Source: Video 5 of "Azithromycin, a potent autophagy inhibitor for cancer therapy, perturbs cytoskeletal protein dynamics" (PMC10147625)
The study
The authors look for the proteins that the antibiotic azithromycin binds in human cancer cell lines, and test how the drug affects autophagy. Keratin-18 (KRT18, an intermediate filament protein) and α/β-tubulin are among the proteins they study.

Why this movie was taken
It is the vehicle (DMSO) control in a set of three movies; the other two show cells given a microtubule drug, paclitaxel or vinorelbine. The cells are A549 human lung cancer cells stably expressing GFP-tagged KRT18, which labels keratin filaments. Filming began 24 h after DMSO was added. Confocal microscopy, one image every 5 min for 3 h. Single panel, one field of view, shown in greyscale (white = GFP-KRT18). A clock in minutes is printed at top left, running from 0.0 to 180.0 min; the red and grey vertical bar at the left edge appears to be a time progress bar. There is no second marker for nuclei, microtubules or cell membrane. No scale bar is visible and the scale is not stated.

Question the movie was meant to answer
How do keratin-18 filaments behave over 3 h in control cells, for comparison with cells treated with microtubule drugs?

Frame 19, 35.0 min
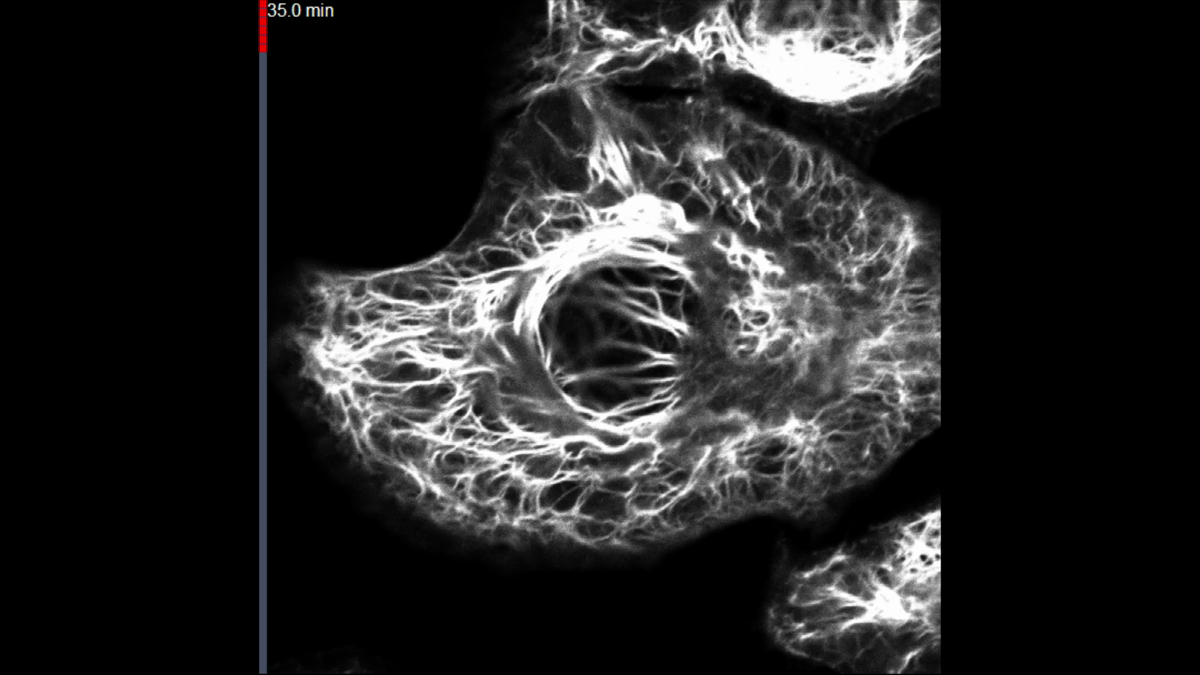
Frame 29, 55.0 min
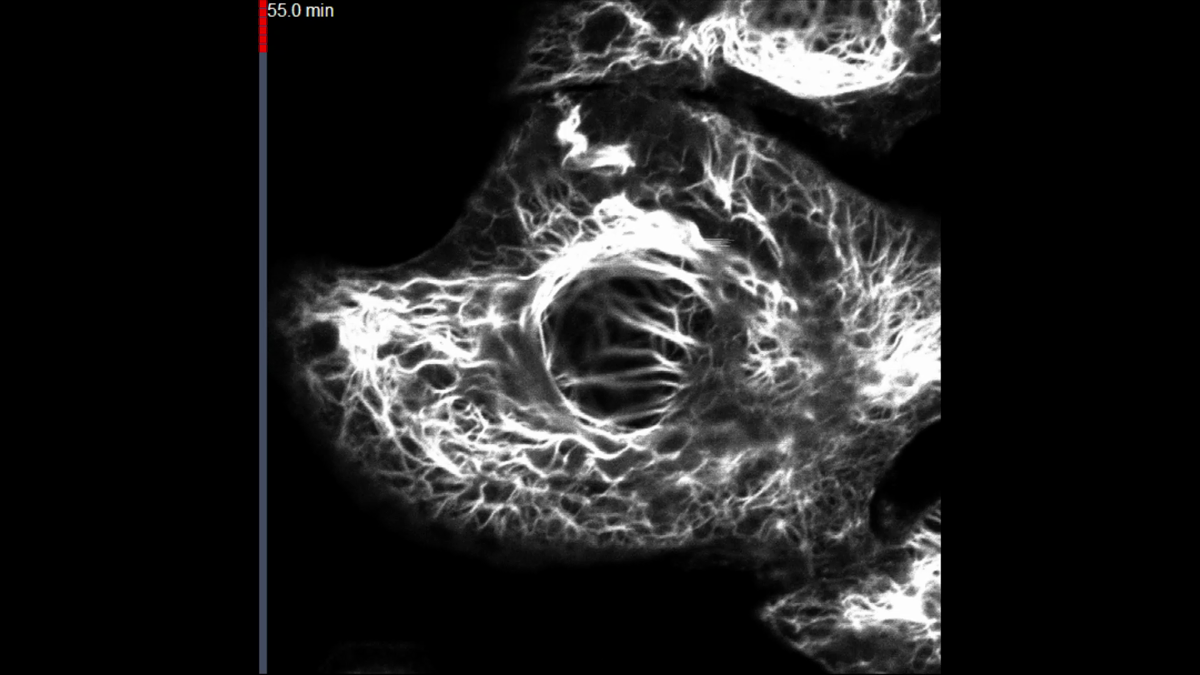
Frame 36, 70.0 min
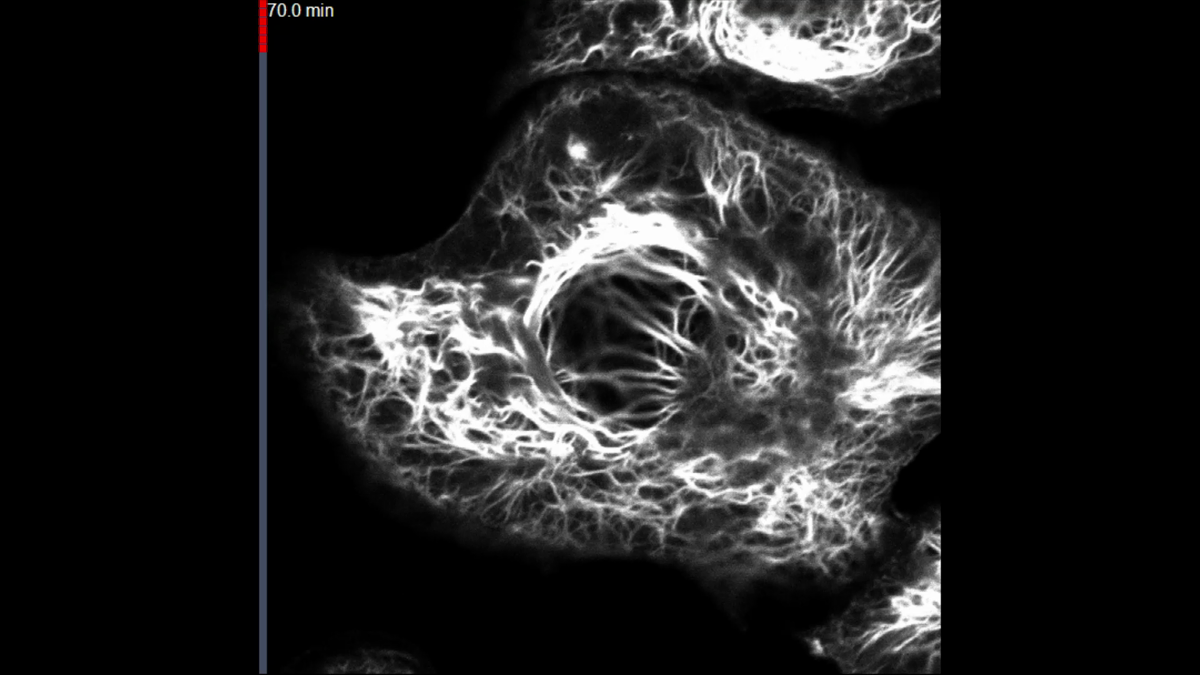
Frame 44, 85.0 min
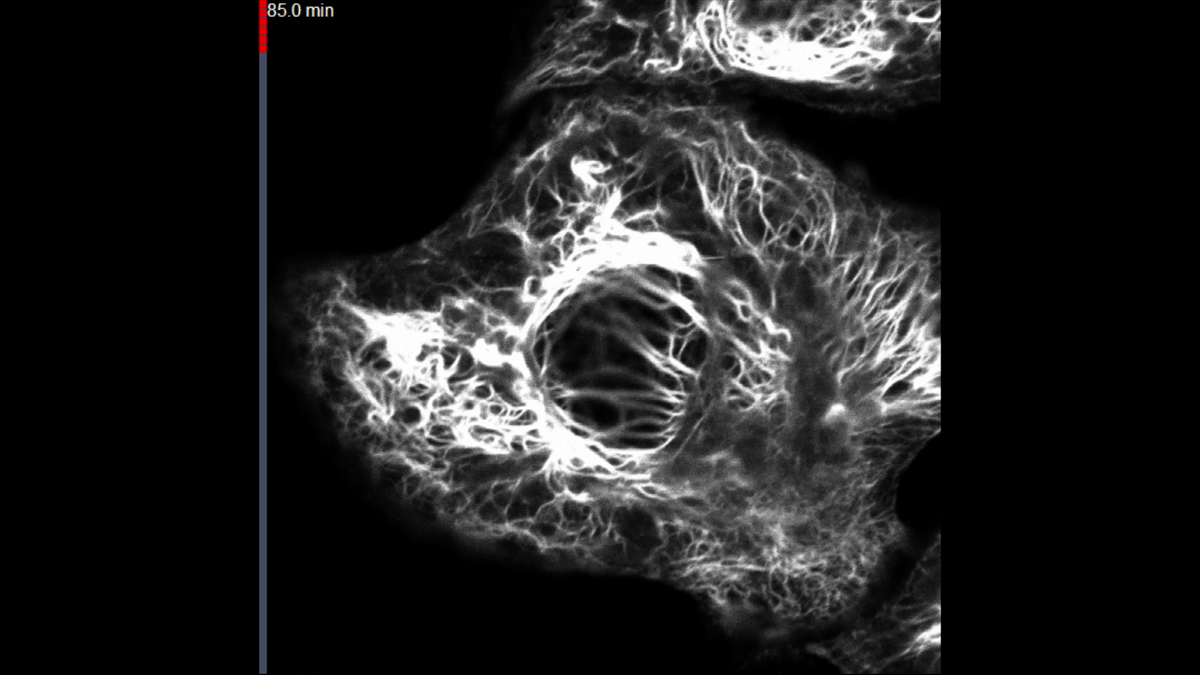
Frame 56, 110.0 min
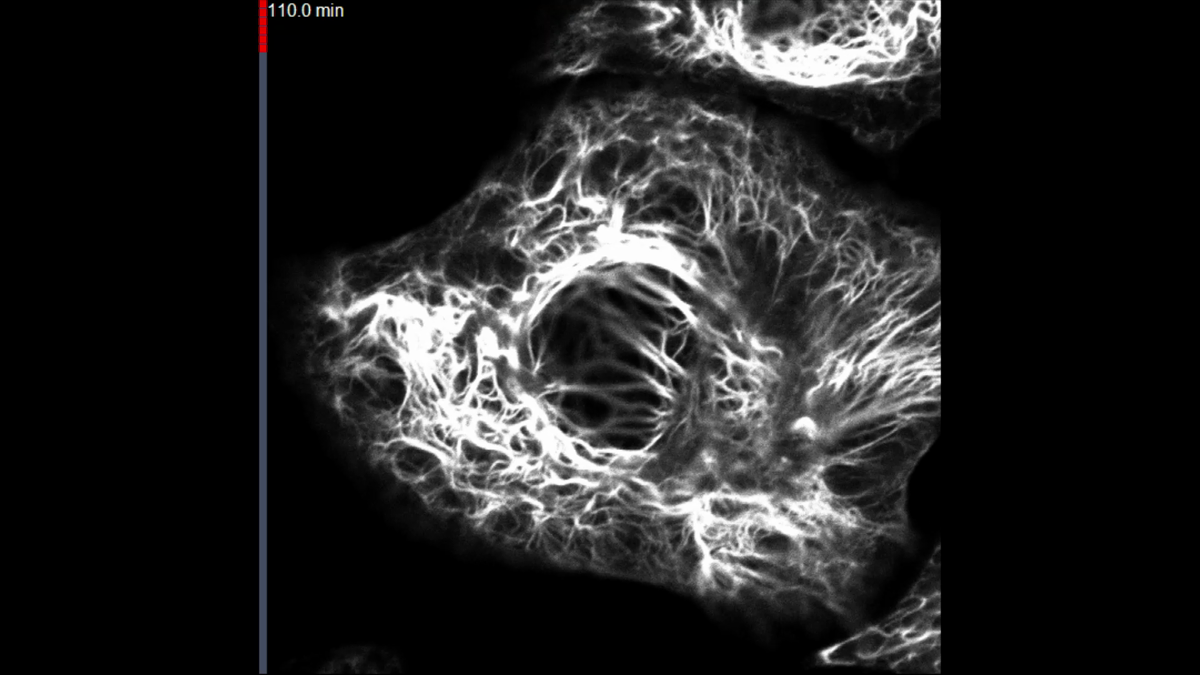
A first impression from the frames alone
A keratin cable parts, its cell-edge piece buckles, coils, uncoils and is then drawn back to the cage. Seen: between 35 and 40 min the cable becomes two pieces. The inner piece joins the cage. The outer piece folds into a zigzag by 55 min, looks like a compact dot at 70 min, is a hook again by 85 min, and lies among the strands feeding the cage by about 105 min. Known: keratin filaments are very extensible and usually resist breakage, and inward transport is described in epithelial cells. Inference: a pre-tensed bundle was broken or severed, and the cell then reused the whole bundle instead of dissolving it. Salvage of an intact fragment over about an hour would be a different repair route from subunit turnover. The middle of the cable may instead have left the focal plane.

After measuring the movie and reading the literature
A slack keratin cable crumples and moves inward
In one untreated cancer cell, a thick keratin cable splits in the image into two pieces and the outer piece crumples and is carried, as a bright lump, to the side of the keratin cage around the nucleus, but one optical section cannot show whether the cable really snapped.

What cannot be settled comes first. A real break needs a z-stack, reuse of the piece needs photoconversion, and tension needs cutting or myosin inhibition. None exists in these files, so rupture, salvage and cause stay untested.

What is seen is clear. In one untreated A549 cell a thick, straight keratin cable runs from the nuclear cage into an arm that meets the upper neighbour. From 35 min its middle dims, and by 40 min there are two bright pieces. The inner piece clumps and merges with the cage. The outer piece folds into a zigzag by 55 min, is a hook at 60 min, a small dot at 70 min, a hook again by 85 min, and lies beside strands at the cage by 105 min.

A second control movie holds one similar event: a straight cable separates from a strand feeding a nuclear cage, goes wavy, collapses into a lump in about 10 min, and the lump lasts about 25 min. So parting, buckling and compaction are seen in 2 of 2 events, but arrival at the cage in only 1 of 2. The drug movies held no comparable cable and test nothing.

The likeliest cause of the crumpling is slack as an arm or contact withdraws. Strands beyond the cell border narrow to 45 min and are gone by 50-55 min, as the zigzag forms. Against this as the cause of the parting, the parting came before clear withdrawal in both events.

A complete break is not shown. The gap holds a smooth dim band on the cable line through 55 min, travels toward the cage and does not clearly widen. That suits a cable arching out of the section, or a thin link, as well as a break. Coiling then uncoiling is better read as tilt: the piece dims 2.7-fold by 70 min and brightens 3.2-fold by 85 min, while nearby sharpness dips at most about 15%, at 65 min. Saturation rules out a mass test.

The paper states only that keratin moves from periphery to centre, and shows stills. Buckling of slack keratin bundles and inward flow ending in the cage are both described; the former study saw no rupture at large strain, which counts against a break here. What remains new is one large piece followed to the cage in one cell, in a limited search. I score it as a new case of known behaviour.

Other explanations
The first three divide what happened at mid-cable; each can coexist with the main explanation.
1. Full mid-cable rupture or severing: about 35%. For: inner piece clumps, outer piece later stands alone as a hook; a similar parting in Video 1. Against: dimming is gradual from 35 min, a dim band persists to 55 min, the gap does not clearly widen, and both borders move inward together.
2. Middle leaves the optical section, no break: about 40%. For: upper cable hazy at 20-35 min and sharp at 40; the outer piece dims 2.7-fold by 70 min and brightens 3.2-fold by 85 min, best read as tilt. Against: no in-focus link is seen at 60-80 min.
3. A thin residual link of few filaments: about 25%. For: the dim band. Against: the band is smooth, not a resolved strand.
4. Coiling and uncoiling in the plane, rather than tilt: about 15%.
5. The whole piece dissolves and new filaments form: about 10%. Against: a lump is followed image by image to ~115 min. For: fine new strands appear at the edge from ~70 min, and partial turnover is untestable.
6. Drift, bleaching, repeated frames or whole-field focus jump as the cause of the whole event: under 3%; the small dip at 65 min could add slightly to the dimming.

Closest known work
Nearest opened: PMC3283645 (keyword passages): keratin bundles in stretched and released keratinocytes go wavy, described as buckling, with no rupture at up to 133% strain. Same: slack keratin bundles buckle. Differs: imposed stretch, no separate piece, no carriage inward; its lack of rupture also speaks against a break here.
PMC7067805 (opened, keyword passages): filaments form at the edge, move inward, bundle, and join the nuclear cage or disassemble. Same: inward carriage and cage integration. Differs: flow of patterns, not one thick detached bundle.
PMC7924876 (opened, keyword passages): drug-induced retraction of the network, radial filaments judged tense, perinuclear ones relaxed. Differs: drugs, anchors kept.
PMC13558057 (opened; returned passages were methods and references only, abstract seen): supracellular keratin bundles in stretched epithelia.
PMC5996934 (not opened, abstract only): keratin retraction in pemphigus-antibody cell dissociation.
Left as new: one large keratin piece followed for about an hour from a slack cable to the side of the cage, in one cell. The searches cover titles and abstracts of open papers only.

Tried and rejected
- Duplicate or spliced images: removed, 37 unique images.
- Global defocus as cause of the dot: rejected as main cause; only a ~13-15% dip in two regions at 65 min.
- Abrupt break within one 5-min step: rejected, dimming is gradual from 35 min.
- Summed intensity as a test of mass conservation: rejected, saturation and merging; threshold 140 joins the cage in several images and threshold 170 splits the 50-min zigzag.
- Brightest-path test after 60 min: rejected, other strands offer paths and the target changes to the cage.
- Drug movies as negative controls: rejected, sparse sampling and no comparable stretched cable.
- Fields 2 and 3 of Video 1, sampled sparsely, showed no clear further case.

